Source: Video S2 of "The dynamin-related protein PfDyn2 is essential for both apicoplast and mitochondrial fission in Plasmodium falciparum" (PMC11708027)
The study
The authors put PfDyn2 under aptamer control in blood-stage P. falciparum, so that the protein is made with anhydrotetracycline (aTc) and depleted without it. They film live schizonts (dividing parasites) inside human red blood cells to test what PfDyn2 does.

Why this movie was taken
It is the PfDyn2-depleted (no aTc) partner of a PfDyn2-sufficient control, Video S1. The condition is taken from the caption and file order; no label in the frames confirms it. The parasites carry ACP leader-mRuby, a fluorescent marker of the apicoplast, a plastid-like organelle; it appears to be displayed here in green. Left: green over transmitted light (grey). Right: green alone. It is a 3D rendering of AiryScan confocal stacks taken every 20 min. The small printed clock appears to run from 0 to about 5 h 20 min; many frames may be interpolated. Scale bar 1 µm (small print).

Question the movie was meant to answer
How do the shape and arrangement of the apicoplast change over time in a parasite depleted of PfDyn2?

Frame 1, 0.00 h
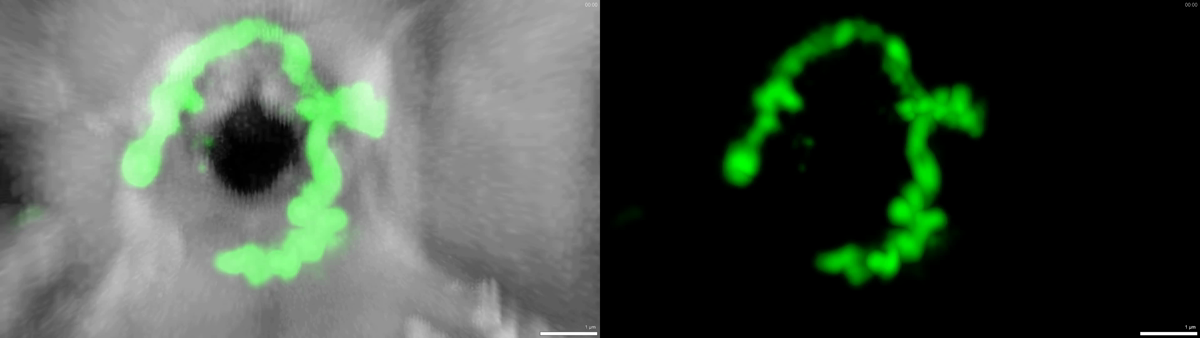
This is a single *P. falciparum* schizont inside a red blood cell, with its apicoplast still an elongated, branched organelle that has not been parcelled out to daughter cells. The ACP leader carries mRuby through the secretory pathway into the apicoplast lumen, so the signal outlines the organelle's interior. The tubule arches around the dark body, most likely hemozoin, the crystallised heme left from hemoglobin digestion in the food vacuole. It has a prominent side arm, short buds and a swollen end, and it looks continuous, although gaps finer than the resolution would be missed.

The apicoplast is a four-membraned plastid relic that makes isoprenoid precursors. The parasite cannot build it from scratch, so every merozoite must inherit one. From other work, the organelle elongates and branches as nuclei multiply, then divides late, around segmentation, into one piece per merozoite. Dynamin-related proteins assemble on membranes and use GTP to constrict and cut them; in *Toxoplasma*, the relative DrpA is needed for apicoplast fission.

The experiment asks whether this network can still separate with PfDyn2 depleted. A branched apicoplast is normal at this stage, so the frame shows no defect yet. The beading may reflect uneven tubule width or early constriction, and does not prove fission.

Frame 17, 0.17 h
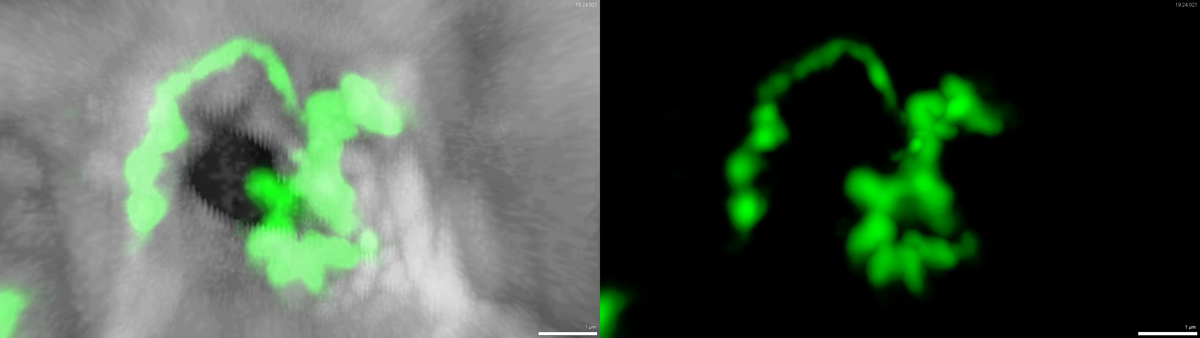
Within one 20 min imaging step (the printed clock reads about 19-20 min), the apicoplast has rearranged its branches without clearly dividing. The tubule arching over the hemozoin is now thinner and dimmer, so it holds less mRuby-filled lumen per unit length. Its free end has become a short row of swellings, and the opposite side is gathered into thick, lobed branches, some overlapping the hemozoin. Lumen contents and membrane have probably shifted from the arch into these lobes as the branches moved. The hemozoin has moved too, so parasite rotation may explain part of the apparent bunching.

The arch tapers almost to nothing where it meets the lobed mass, but a faint link seems to remain. Stretching or uneven membrane tension could narrow a tubule this way without a dynamin cutting it, so thinning and beading do not show that fission has begun. With PfDyn2 depleted, the useful test is whether such thin bridges ever break.

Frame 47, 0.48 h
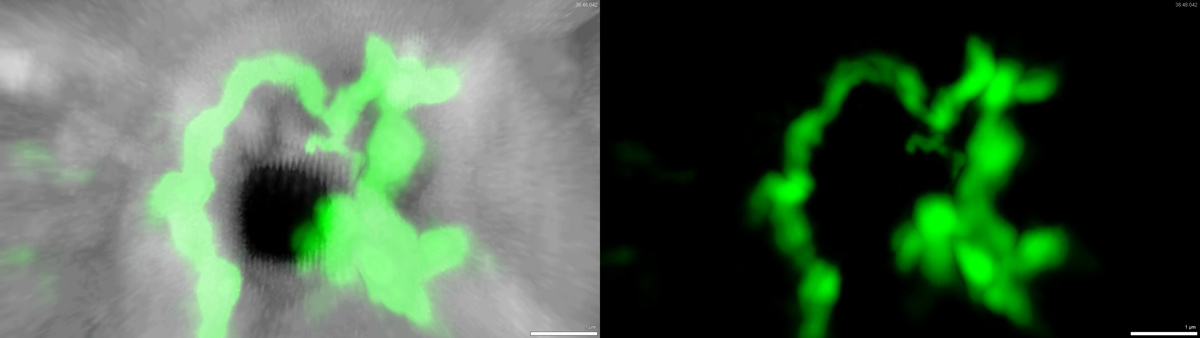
The apicoplast has not cut its thinnest link but has widened it, which argues that the earlier narrowing was reversible. By the next imaging step (the clock reads about 39 min), the crest of the arch measures about 0.4 µm across, up from about 0.25 µm at its thinnest. Where it had tapered almost to nothing, it now joins the lobed branches at a V-shaped bend that looks continuous. Its mRuby signal is no brighter at the centre, so membrane tension may have relaxed and let the tubule spread, with only a modest return of lumen contents.

The arch's beaded free end is now a longer, more even tubule running out of view, so those swellings were probably not separating pieces. The lobed side has opened into distinct, still-joined branches. A fine wavy thread beside the junction could be a very thin tubule, though it is near the resolution limit and could be texture from image processing.

The viewpoint tilts between imaging steps, so some of the rearrangement I earlier attributed to parasite rotation may be the rendering. Continuity could reflect missing PfDyn2, or simply a schizont not yet at its fission stage.

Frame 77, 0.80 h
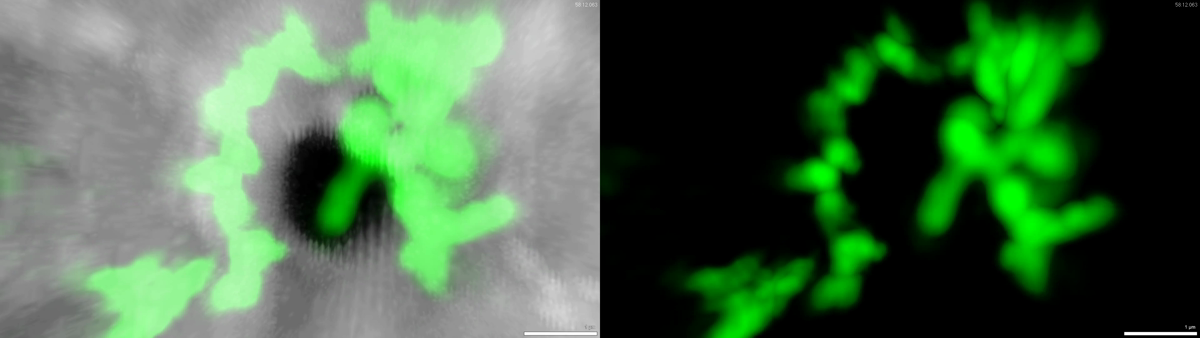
The apicoplast has become beaded along its arch: the smooth tubule is now a chain of swellings joined by narrow necks, while its opposite side has gathered into thicker, crowded lobes. This happened within one 20 min imaging step; before it, only the viewpoint turned. Lumen and membrane have probably redistributed into the swellings, through membrane tension or constriction by machinery other than PfDyn2. The earlier narrowing reversed, so these necks need not be committed division sites.

The arch again thins to a faint strand, or possibly a gap, beside the lobed branches, and another gap seems to set its lower end apart from a branched cluster newly in view. Neither proves fission, because a tubule too dim or too thin to resolve could still join them. The cluster may not belong to this parasite at all: signal at the edge of the field on the same side at the first imaging step could be a neighbour's apicoplast.

On the lobed side, a blunt finger now extends from a bright knob across the hemozoin, still joined to its neighbours. The wavy thread is no longer visible, so it was short-lived, hidden from this view, or never a real tubule.

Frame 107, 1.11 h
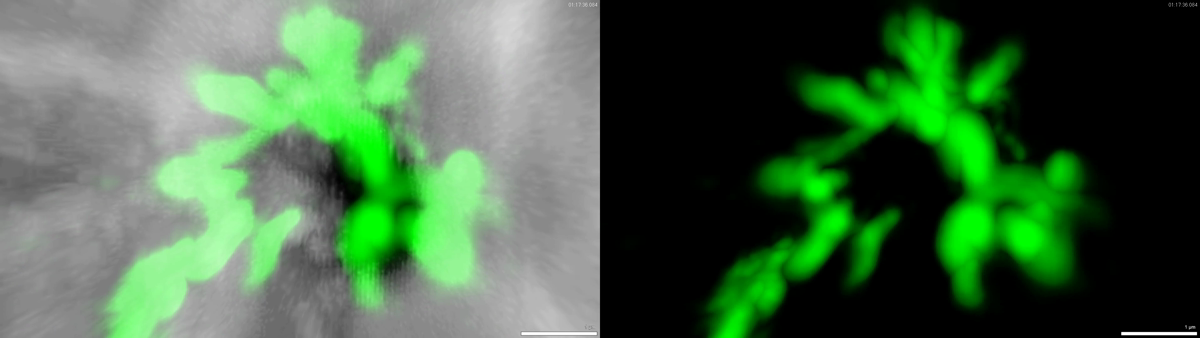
The apicoplast has reorganised again in one imaging step (clock about 1 h 17 min), from a beaded chain into blunt branches radiating from a thick trunk beside the hemozoin. Most of the arch's necks have filled out, which favours reversible beading over committed division, as expected if PfDyn2 is needed to complete the cut, but a schizont not yet at fission would look the same. The arch's lower end now lies against the outer cluster, yet turning the view opens a dark seam between them. The cluster also lies about 3.5 µm from the hemozoin, beyond the other branches, so it may be a neighbour's apicoplast rather than a rejoined end.

In expanded schizonts, apicoplast branches make few or no contacts with the centriolar plaques of the nuclei until segmentation starts, when every branch holds one (PMC10727503). These fingers could be approaching that stage, though no nuclei are labelled here.

A thin oblique strand still appears to link the arch to the trunk. Two short rods, one beside the hemozoin and one near the branched tuft, look detached, but a link too dim to show could be missed. Fine threads appear near the tuft; they may be thin tubules or processing texture.

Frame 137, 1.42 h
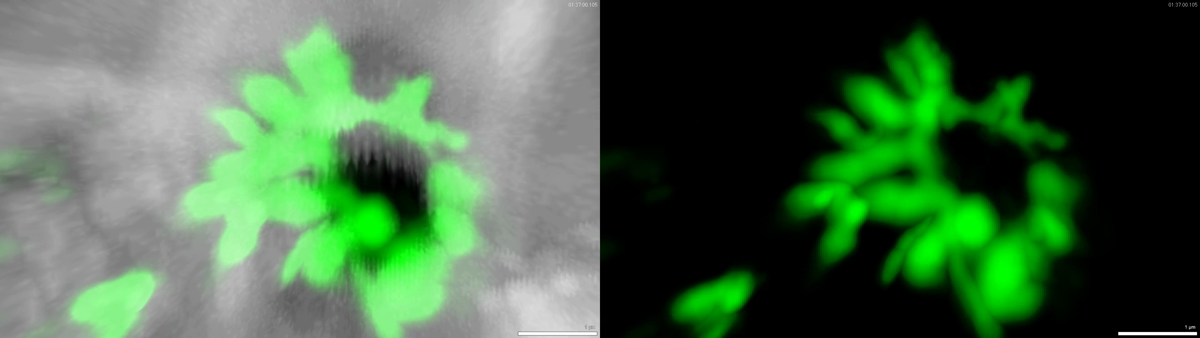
The apicoplast has drawn most of its branches into a rosette around the hemozoin, in a single imaging step (clock about 1 h 37 min); before it, only the viewpoint rocked. Where the arch and trunk were distinct, blunt fingers now radiate outward, many meeting at shared bases beside the pigment. In other work, normal schizonts in early segmentation hold a crown-shaped apicoplast, still one branched organelle, that touches every centriolar plaque, and the crown forms normally without PfAnchor, a PfDyn2-binding fission factor (PMC12083691). This rosette looks like that crown, so branch positioning has probably proceeded with PfDyn2 depleted. Its joined inner ends are normal for this stage and are not yet a defect.

One lobe lies well outside the rosette with no visible link. It sits about 3.7 µm from the hemozoin, while the longest fingers reach about 2.5 µm, so a neighbouring parasite's apicoplast is likelier than a piece cut from the arch. A slender rod near the hemozoin now converges on the fingers, so the rods I thought looked detached may have been connected. Opposite the thick fingers, a thin, knobbly branch still bridges part of the rosette, showing a narrow neck that remains apparently uncut.

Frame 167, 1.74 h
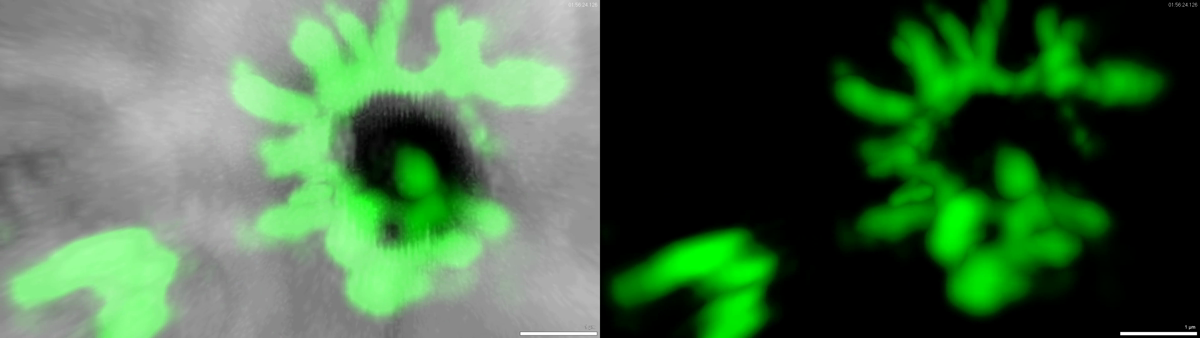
The apicoplast has spread its rosette into a more open wheel in one imaging step (clock about 1 h 56 min); before it, only the viewpoint rocked. Slender fingers now radiate from a shared rim beside the hemozoin, and the thin, knobbly branch I noted earlier has probably become a stout one with blunt fingers of its own. Lumen and membrane would then have flowed into it, which argues against its narrow neck being a cut in progress.

On the flank, the broad base has narrowed to a crooked strand that still seems to link the upper fingers to the lower lobes. Across the hemozoin, a faint string of beads spans the other opening; it could be a stretched tubule or a break. The organelle is therefore extending branches and thinning its links with no clear general separation, which fits a need for PfDyn2 in the final cut but does not establish it, because a joined crown also precedes normal fission.

The outlying lobe now appears as a large, two-armed structure about 4 µm from the hemozoin and running out of view. Its size and distance favour the apicoplast of a neighbouring parasite.

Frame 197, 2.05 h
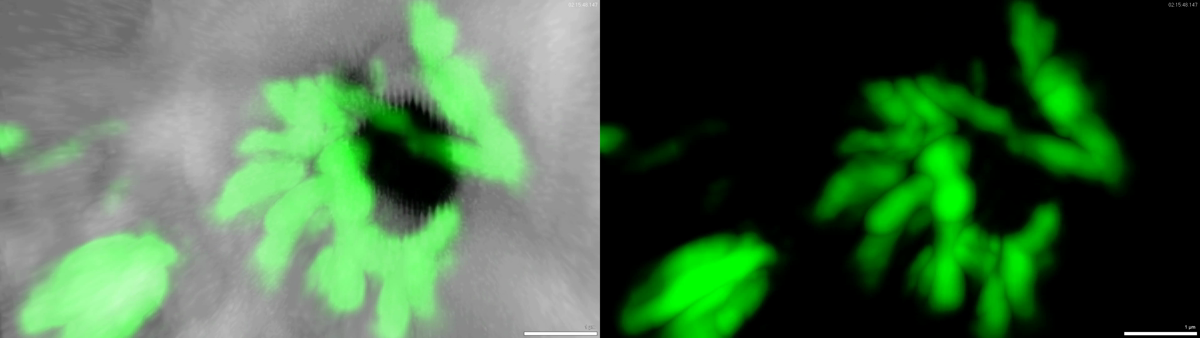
The apicoplast has reshaped its wheel into a crowded fan of more uniform, finger-like branches in one imaging step (clock about 2 h 16 min); before it, only the viewpoint drifted. Most fingers still converge on thick, bright bases beside the hemozoin. Similar lengths and an outward orientation would suit one branch being readied per daughter, but neither nuclei nor merozoite membranes are labelled.

A stout, V-shaped arm now lies across the hemozoin from the fan, apparently joined to it by a slender tubule pinched midway. The pinch may be a stretched neck still uncut, or two rods overlapping end to end. Below the arm's bend, the beaded string is no longer visible and a clear gap remains. The string may have broken or been drawn in, but the parasite's changed orientation prevents matching that site. The small rod beside the tubule also has no visible link.

The organelle therefore keeps multiplying or extending branches while most remain joined at their bases. The outlying structure is now a compact bundle of parallel lobes, still of uncertain ownership.

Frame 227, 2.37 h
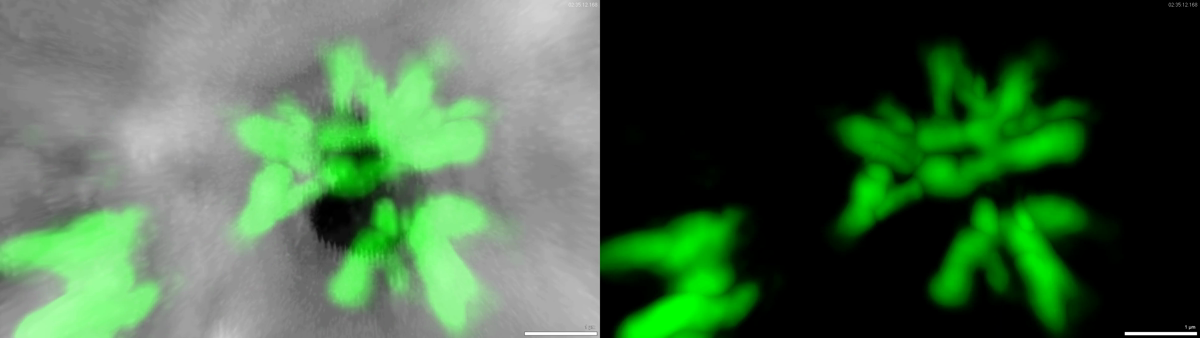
The apicoplast has regrouped its fan into a starburst around the hemozoin in one imaging step (clock about 2 h 35 min); before it, only the viewpoint turned. Fingers now point outward on nearly every side, as expected if branches are spreading toward daughters forming around the food vacuole. Their inner ends still meet: thick bars crossing the hemozoin link the fingers on either side, so the centre of the organelle remains a shared trunk.

A smaller group of three or four rods, converging on its own base, now lies across a clear dark gap from this main cluster. The network may have split into two multi-branched parts, or a thin or deeper tubule may still join them. Even a real break here would leave several branches per piece, well short of one apicoplast per merozoite. That fits impaired fission without PfDyn2, but also a normal schizont partway through division.

The outlying bundle has opened into joined, angled lobes, so it too is a branched apicoplast structure, still of uncertain ownership.

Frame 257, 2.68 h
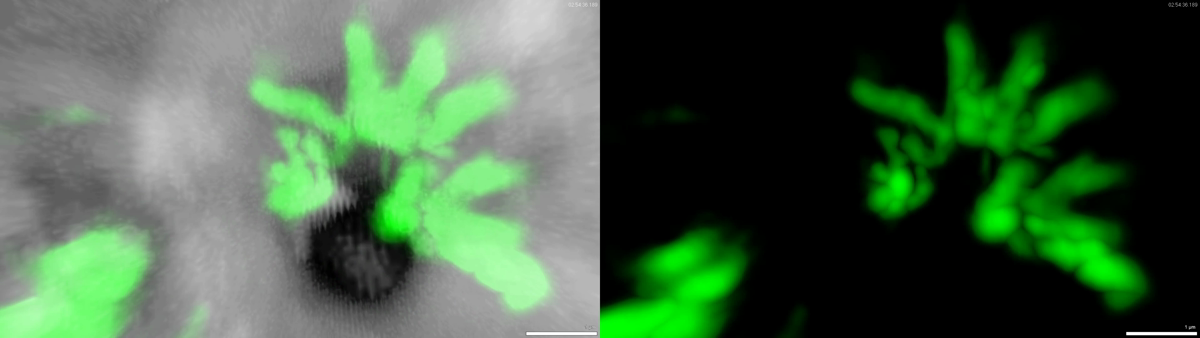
The apicoplast has rearranged its starburst into an open horseshoe of longer, slimmer fingers beside the hemozoin, again in one imaging step (clock about 2 h 54 min); before it, only the viewpoint rocked. Four or five fingers now spread from a shared base, like a hand. Lumen and membrane have probably moved out of the trunk into these branches, although parasite rotation could also explain why no thick bars cross the hemozoin.

The group that lay across the dark gap now sits close to the fan, with a faint thread and a short rod between them. The gap had persisted as the viewpoint rocked, so any link there is very thin, but the thread keeps a split unproven. Within this group, narrow dark seams set a bent rod apart from a row of bright lobes, and a knobbly cluster has formed on the opposite flank. These could be constrictions, breaks or overlapping branches. Branch shaping thus continues while several fingers still share a base, consistent with impaired fission or with division not yet due.

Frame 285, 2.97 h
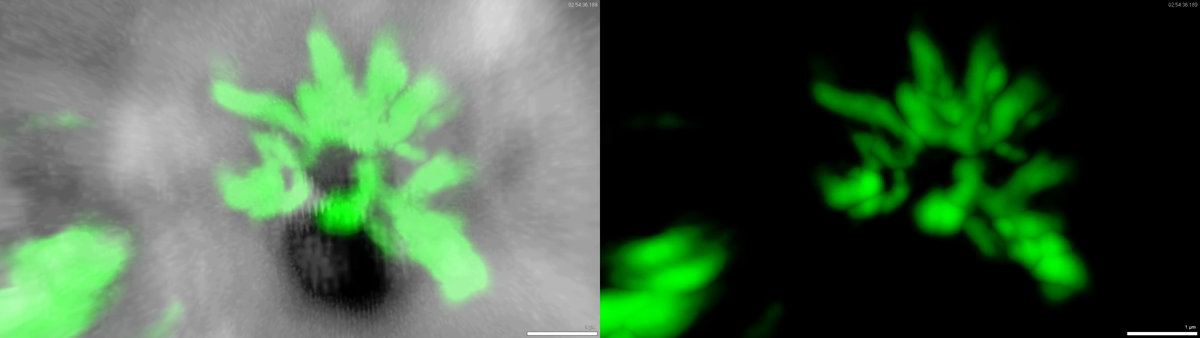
The apicoplast has not visibly changed: the clock still reads about 2 h 54 min and only the viewpoint turns, so this is the same organelle seen from another side.

The new angle bears on which branches are joined. The bent rod and the neighbouring finger now meet in a Y, so they probably share a base. The rod's tip also tapers to a point touching the base of the fan, which makes a narrow bridge between the two groups more plausible, though contact in projection cannot prove a continuous lumen. The faint thread I noted there is no longer distinct and may lie behind the rod.

Dark seams still separate the rod's bright knob from a dimmer short rod and the row of lobes, and the small rod beside the fan still has no visible link. These are the better candidates for real breaks. The knobbly cluster opens into a loop of thin tubules, so some of its knobs were probably overlapping branches. Several fingers still share bases, so separation remains incomplete at best.

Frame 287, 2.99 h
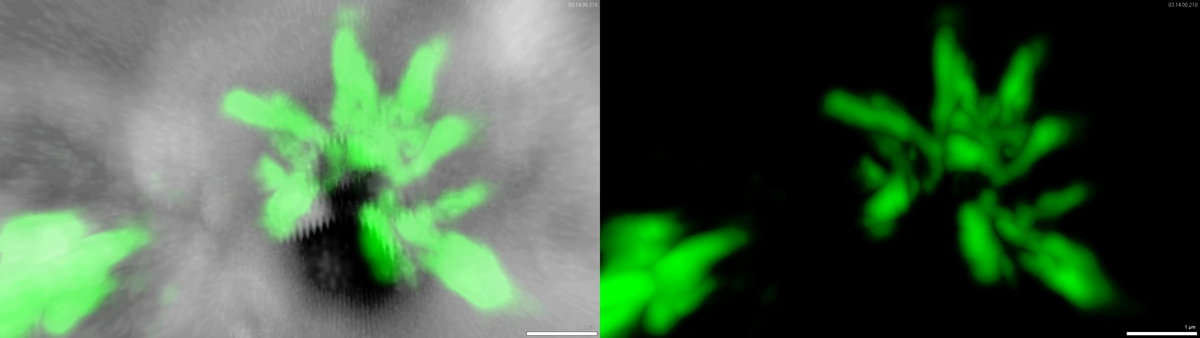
The apicoplast has sharpened its branches into well-spaced fingers in one imaging step (clock about 3 h 14 min), but most still share inner ends. The fan's fingers run down to a bright block beside the hemozoin, and one curves back to it around a small opening, so the centre remains a looped, joined trunk. The row of bright lobes has become a smooth, thick branch, so its seams were probably uneven filling or overlap rather than cuts, a correction to my calling them better candidates for breaks.

The bridge I thought plausible looks weaker: the bent rod is now stout and straight, and its tapered tip ends just short of the fan across a dark gap. This may be a real split into multi-branched parts, or a link too thin or too tilted to see. On the opposite flank, the loop has condensed into rods, with faint tubules still reaching toward the longest finger.

Branch shaping therefore continues ahead of separation, as expected if the final cut needs PfDyn2, though normal late timing remains possible. The small rod can no longer be identified.

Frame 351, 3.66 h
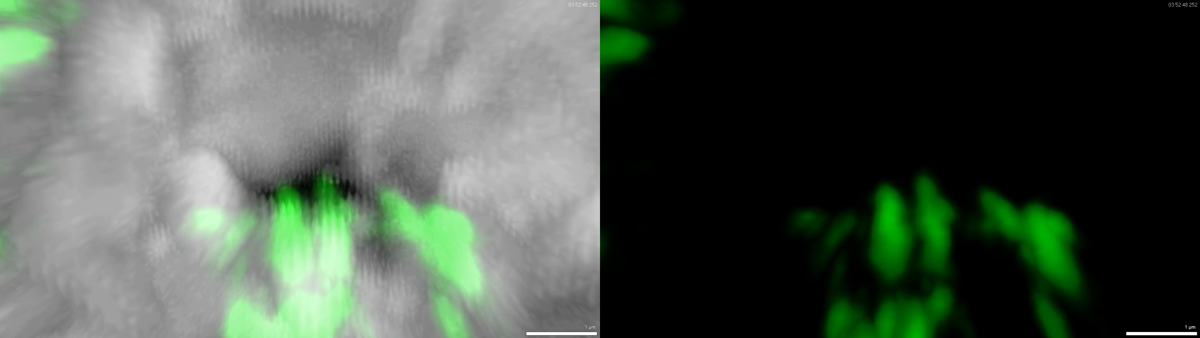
The apicoplast kept remodelling its branches through the first of two imaging steps (clock about 3 h 33 min) without clearly separating them. The fan's fingers slimmed but still converged on a bright knob beside the hemozoin, so its shared base persisted. In the second group, a slender finger became distinct beside the stout rod, and the thick branch was again a chain of swellings. Recurring beading suggests reversible narrowing, probably from lumen and membrane redistribution, and means my reading of the seams as uneven filling was too firm. A dark gap still lay between the groups, with no clear bridge.

By the next step (about 3 h 53 min), only a thin strip of the hemozoin remains and much of the organelle is out of view. The parasite may have turned edge-on, or part of it may have left the imaged volume. Parallel rods lie beside the pigment, with thin dark seams between their ends and lobes beyond; these could be cuts, necks or overlap. The large change of view prevents matching branches, so the fan's apparent loss is not evidence of fission, and this frame cannot show whether PfDyn2 depletion has blocked the final cut.

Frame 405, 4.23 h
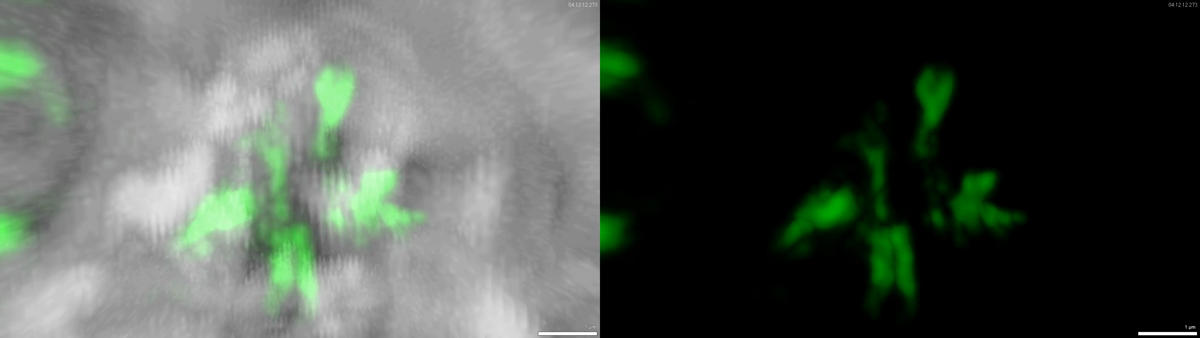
The apicoplast now shows only as several small branch groups, because much of the parasite has probably left the imaged volume in one imaging step (clock about 4 h 12 min). The visible mRuby-filled area falls by more than half, from about 6 to 3 µm², the signal dims, and the hemozoin, normally a dense dark body, is reduced to a faint shadow. This is therefore weak evidence about fission.

What remains is a forked piece on a tapering stalk, a pair of rods meeting in a V, and two clusters of short fingers, set apart by dark gaps that persist as the viewpoint drifts. A slim, dim strand crosses the pigment, with faint beads leading toward the V and beside one cluster. It may be a stretched remnant of the shared trunk or only the weakly imaged edge of a thicker one. Most groups still hold two or more branches joined at their inner ends. Incomplete fission without PfDyn2 would look like this, but so would normal division midway, or a joined network seen only in part.

Before this step, turning the view opened the seams between rods and lobes into a clear gap, so at least some were not necks. The outlying signal now lines a separate rounded body, favouring a neighbouring parasite's apicoplast.

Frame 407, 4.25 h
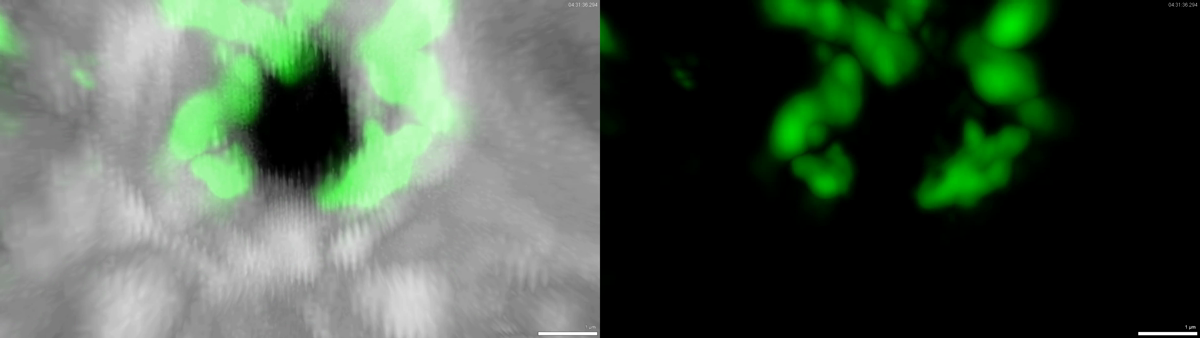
The apicoplast now forms a broken ring of thick lobes around the hemozoin, after one imaging step (clock about 4 h 32 min). The visible mRuby-filled area more than doubles, from about 3 to 8 µm², too much for new growth or import in 20 min, and the hemozoin is again a dense dark body. Both returning together suggests that the parasite has moved back into the imaged volume.

The slim central strand is no longer visible, and a wide gap opens on one side of the ring. The branches are no longer the slim outward fingers last seen clearly at about 3 h 33 min but blunt, swollen lobes. Most still touch or adjoin in chains, and one flank holds a multi-fingered cluster with a shared base. When the PfDyn2-binding fission factor PfAnchor is lost, the undivided apicoplast collapses and tethers daughters together (PMC12083691), so these lobes could be the start of such a collapse. Axial blur could also thicken them, because their outlines are soft, and seams between the rounder lobes could be necks, cuts or overlap. Clumped, multi-lobed pieces fit incomplete fission without PfDyn2, but do not prove it.

